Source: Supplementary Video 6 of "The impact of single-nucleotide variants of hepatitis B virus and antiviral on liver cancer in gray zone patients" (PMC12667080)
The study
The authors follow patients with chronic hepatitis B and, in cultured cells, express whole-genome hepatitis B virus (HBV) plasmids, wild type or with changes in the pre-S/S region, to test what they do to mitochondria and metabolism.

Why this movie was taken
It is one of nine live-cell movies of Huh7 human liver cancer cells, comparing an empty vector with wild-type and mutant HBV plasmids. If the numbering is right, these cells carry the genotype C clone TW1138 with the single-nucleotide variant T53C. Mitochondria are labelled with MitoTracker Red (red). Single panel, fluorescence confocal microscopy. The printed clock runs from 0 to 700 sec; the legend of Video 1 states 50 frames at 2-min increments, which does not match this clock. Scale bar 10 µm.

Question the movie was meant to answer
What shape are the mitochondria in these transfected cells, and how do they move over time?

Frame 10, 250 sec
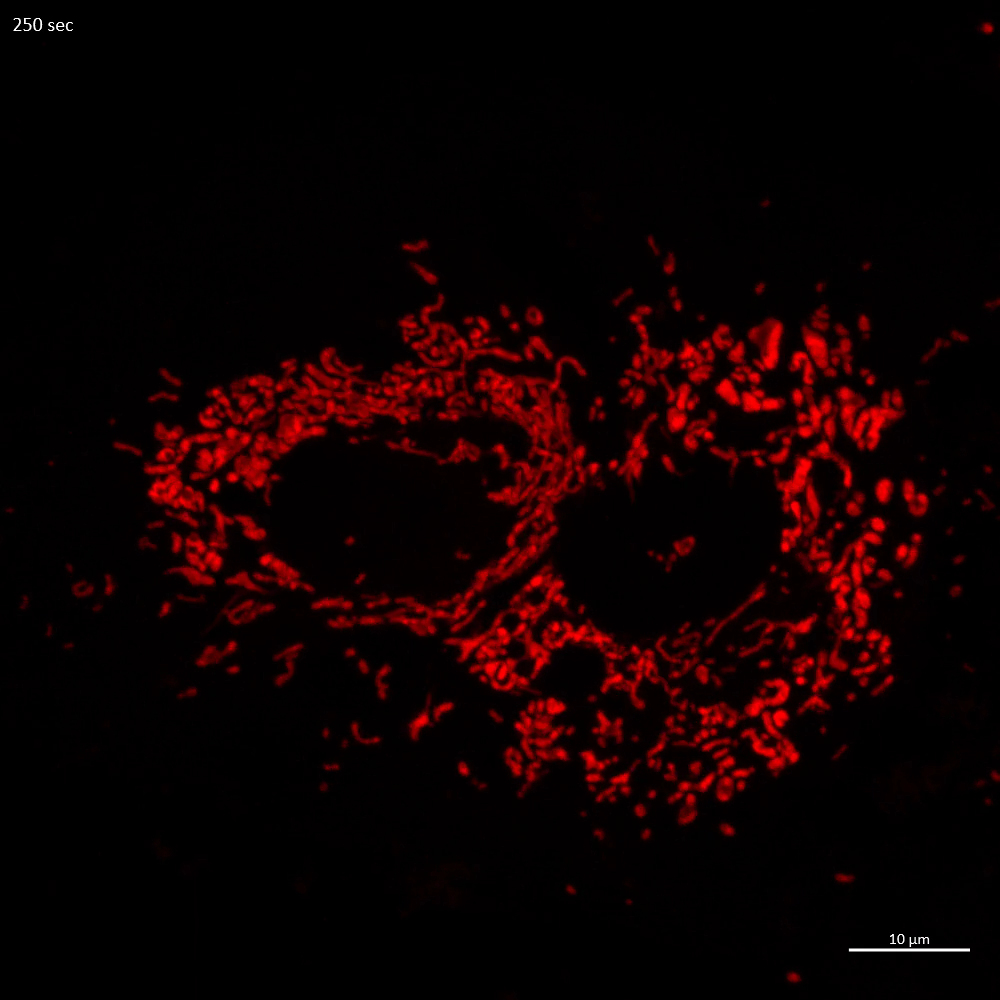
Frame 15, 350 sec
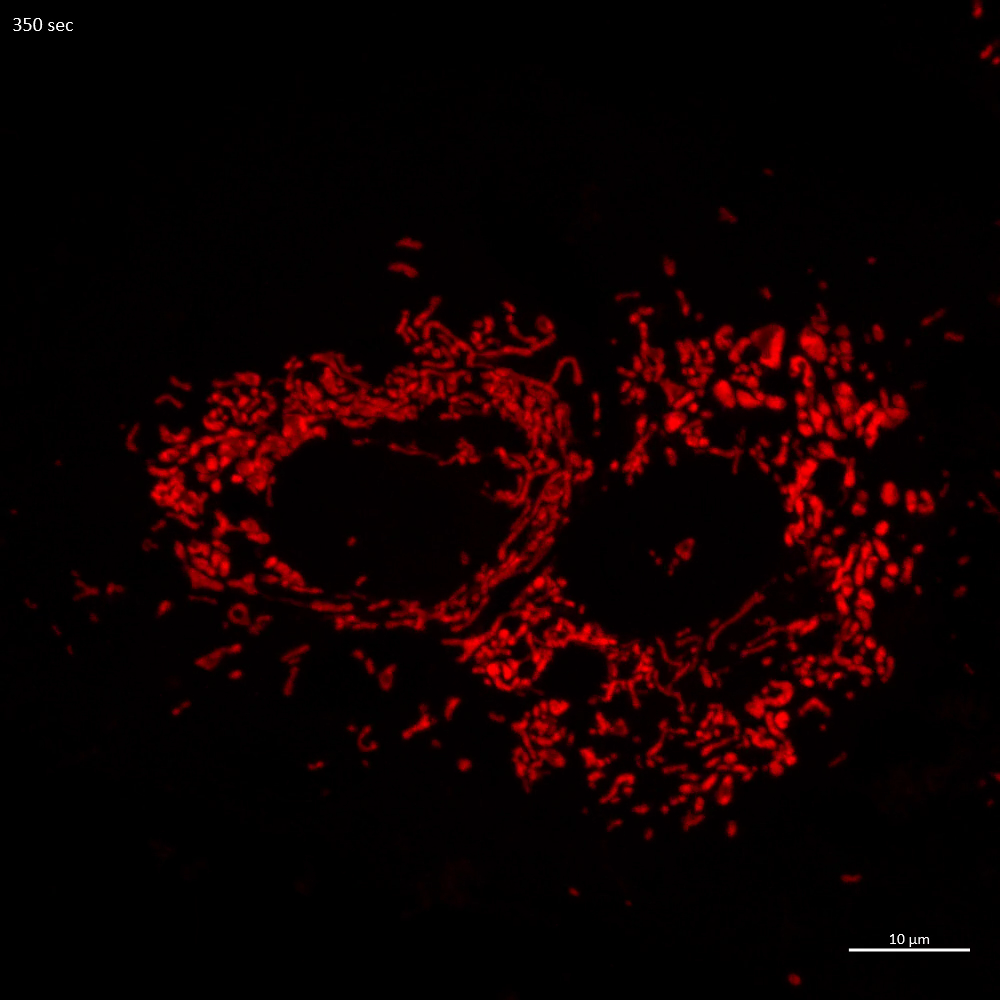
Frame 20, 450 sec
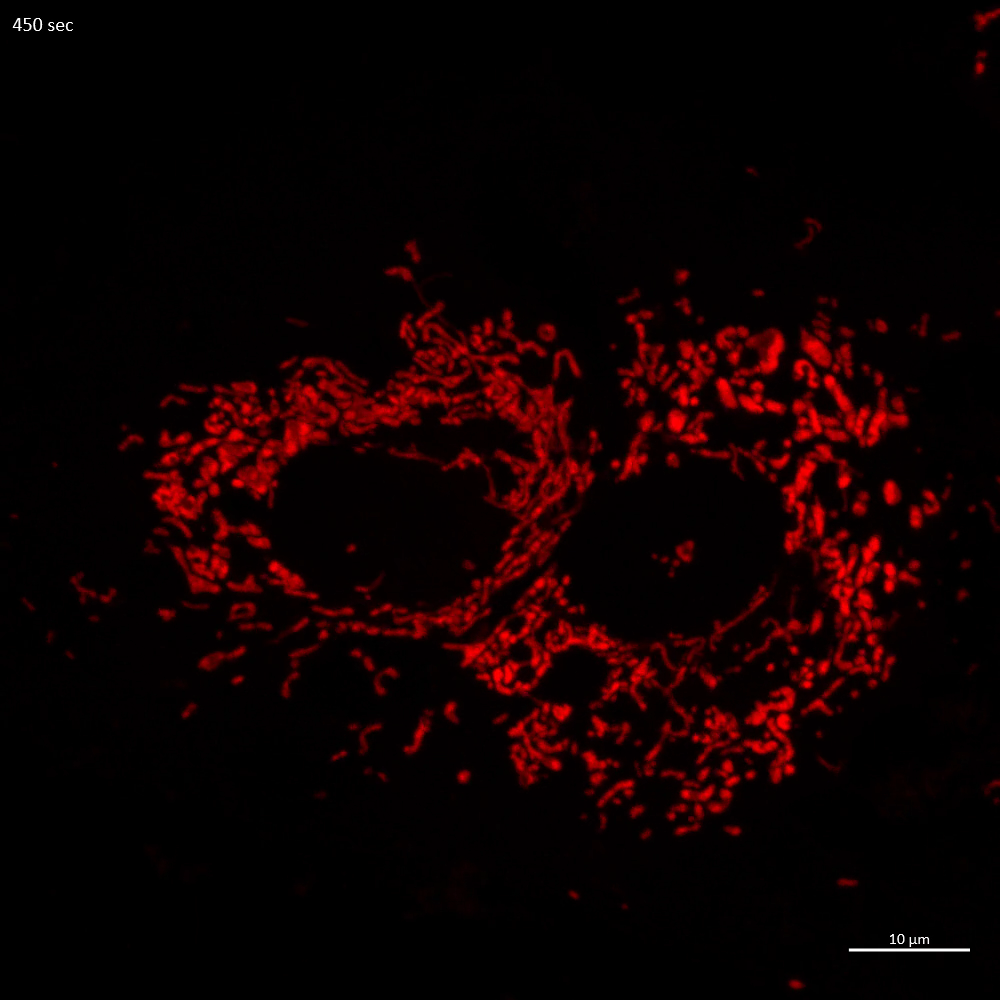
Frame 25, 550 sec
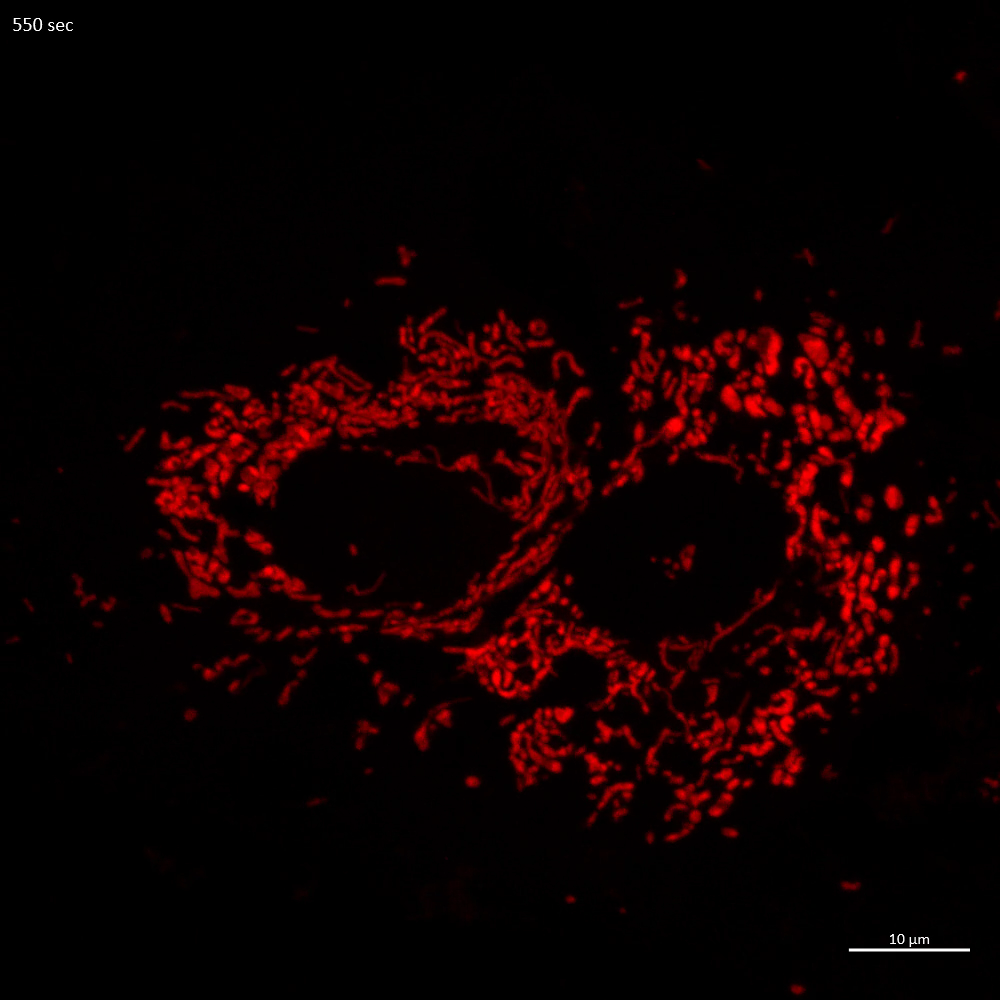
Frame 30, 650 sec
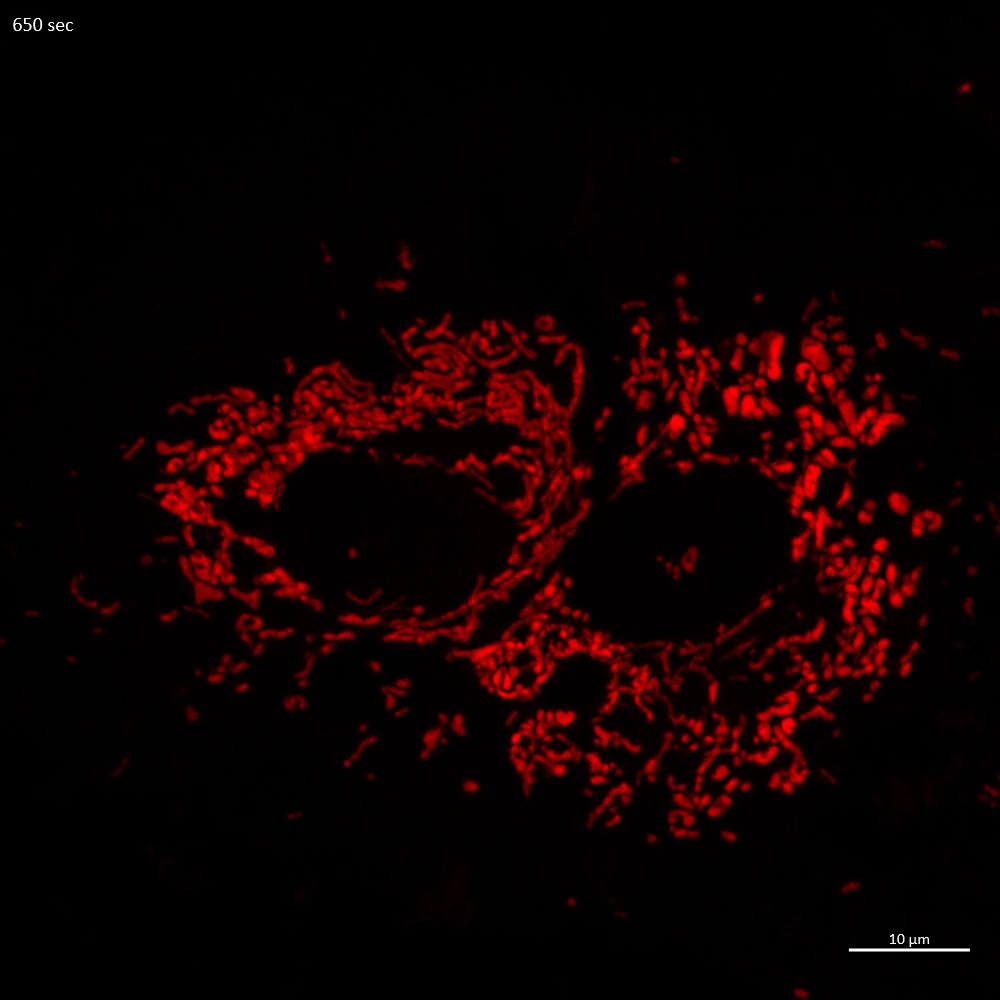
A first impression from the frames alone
A peripheral mitochondrion may stretch, recoil, divide, and send one product far away. Seen: compact, then about 5 µm long and beaded at 300 s, compact again at 350 s, a displaced tailed form at 400 s, and two pieces by 500 s whose summed signal nearly matches the earlier one; the shorter piece continues along the edge to 700 s. Inference: stretching before division followed by one-sided travel suggests motor tension may help select the division site or distribute the product. Gaps of about 50 s leave identity uncertain.

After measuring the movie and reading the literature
A moving mitochondrion that seems to stretch and split
In one liver cancer cell, a small mitochondrion looks drawn out and beaded in one image, is compact in the next and has a second mitochondrion beside it later, but images 50 seconds apart cannot show whether it stretched and divided or simply moved and was joined by a neighbour.

The tests that would show division, imaging every second with one mitochondrion marked and Drp1 and microtubules labelled, cannot be run on this movie. What follows concerns one candidate event in one cell.

Mitochondria at the thin edge of a cell are easy to see singly. The first reader's shapes are in the pixels: a 2.2 µm rod at 250 s, a dim beaded line of 5-6 µm at 300 s, a compact 1.9 µm body at 350 s, a forked body with a fading tail at 400 s, two abutting arcs at 450 s and two separate objects from 500 s. The right-hand object moves along the edge to 700 s. There are only 14 distinct images, about 50 s apart.

The argument for division was that the pieces sum to the parent. They sum to 17.4-18.8 thousand units, matching the drawn-out images (18.1 and 18.2) but not the compact ones (9.2 and 11.7); at 550 s the left piece alone nearly equals the compact object. Measured signal rises with apparent length in 48 of 51 tracked mitochondria, so sums depend on shape. On the other side, those tracks vary by only 8-18%, much less than the twofold change here. Perhaps two mitochondria were involved before 500 s. The sum neither proves nor excludes division.

The stretch is also uncertain. Every time point is a stack of 20 slices. If slices were combined for the movie, which is not stated, a moving object would be drawn several times, and one dot nearby does become a row of spots pointing along its presumed path. But across four movies, length does not follow step size (rho between -0.08 and 0.12). The ten most elongated points had larger steps, too few to decide. The beads are uneven, and the line overshoots the next position. Real elongation and movement smear both remain possible.

Motor tension is untested, and a compact stage lies between stretch and separation. The full sequence was seen in none of four other movies, without an exhaustive search. The role of HBV is untested too.

The paper reports general fragmentation and reduced motility in the passages read, and fixed cells and bar charts in the figures opened. Force-driven tubulation, retraction and fission are already published with causal tests, as is kinesin-driven extension and retraction. Only a cut delayed until after recoil would be left as new, and this movie does not establish it.

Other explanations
1. Real tension-driven elongation, retraction and later division, one daughter carried off (about 20% for the whole sequence). For: such tubulation is established; arcs abut at 450 s and two pieces exist at 500 s; the smear test is negative overall. Against: a compact stage lies between stretch and separation, so no cut site can be tied to the stretch; no labels.
2. Ordinary division near 450 s, unrelated to the 300 s form (about 25%). For: abutting arcs, then two pieces; pair sum near the 450 s value. Against: left piece at 550 s has nearly the whole signal of the 350 s object.
3. The right piece is a separate mitochondrion arriving (about 35%). For: that left-piece sum; a 4.7-5.7k dot near (822,286) at 250-400 s, near (822,300) at 450 s, is absent as such at 500 s, when a 5.9k piece is present about 7-8 µm away. Against: the dot may have merged with the cluster beneath; no intermediate position.
4. Two mitochondria end to end from 300 s, parting later (about 15%). For: signal at 300 and 450 s is near the later pair, and typical within-track signal varies only 10%. Against: one compact object at 350 s.
Remaining about 5%: other causes; noise, drift or repeated frames are unlikely, as neighbours hold position.

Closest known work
Nearest: PMC10998583 (opened), tail-autotomy fission: a thin tubule is pulled from a mitochondrion and is cut or retracts; 6-14% of natural fissions; kinesin pulling drives it, DRP1/MFF are needed, nocodazole leaves few events. Same: elongation, retraction and division under tension, the reader's mechanism. Differs: tested mechanism, other cells, no HBV; the tubule itself is cut. Left as new: only a possible cut after a compact interval, not established here.
PMC7478960 (opened): KIF5B-driven tubules rapidly extend and retract along microtubules. Same: extension and retraction. Differs: described as distinct from fission; concerns mtDNA transport.
PMC3855539 (opened): HBV in Huh7 promotes Drp1-linked fragmentation and perinuclear clustering. Same: cells and virus. Differs: no such event in the passages read.
PMC13627768 (not opened; abstract): review of mitochondrial pearling. Same: beaded line. Differs: our beads may be repeat exposures.
PMC3359327 (not opened; abstract): sequential fission and fusion events in HeLa and MEF.

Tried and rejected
Signal conservation as proof of division: rejected; sums vary twofold in the supposed single object and rise with length in 48 of 51 tracks. Display gamma 1.3-2.4: does not restore conservation. Equal bead spacing as a mark of repeat exposure: not found. Movement smear as a general cause of elongation: not supported, length and step uncorrelated in 4 of 4 movies with tracks, other2 giving no tracks. Origin from the pear-shaped mitochondrion at (670,264): unsupported, it falls from 20456 to 19132 while the new rod has 9151. Automatic search for single-image long forms: several hits were segmentation changes, so no rate is claimed.

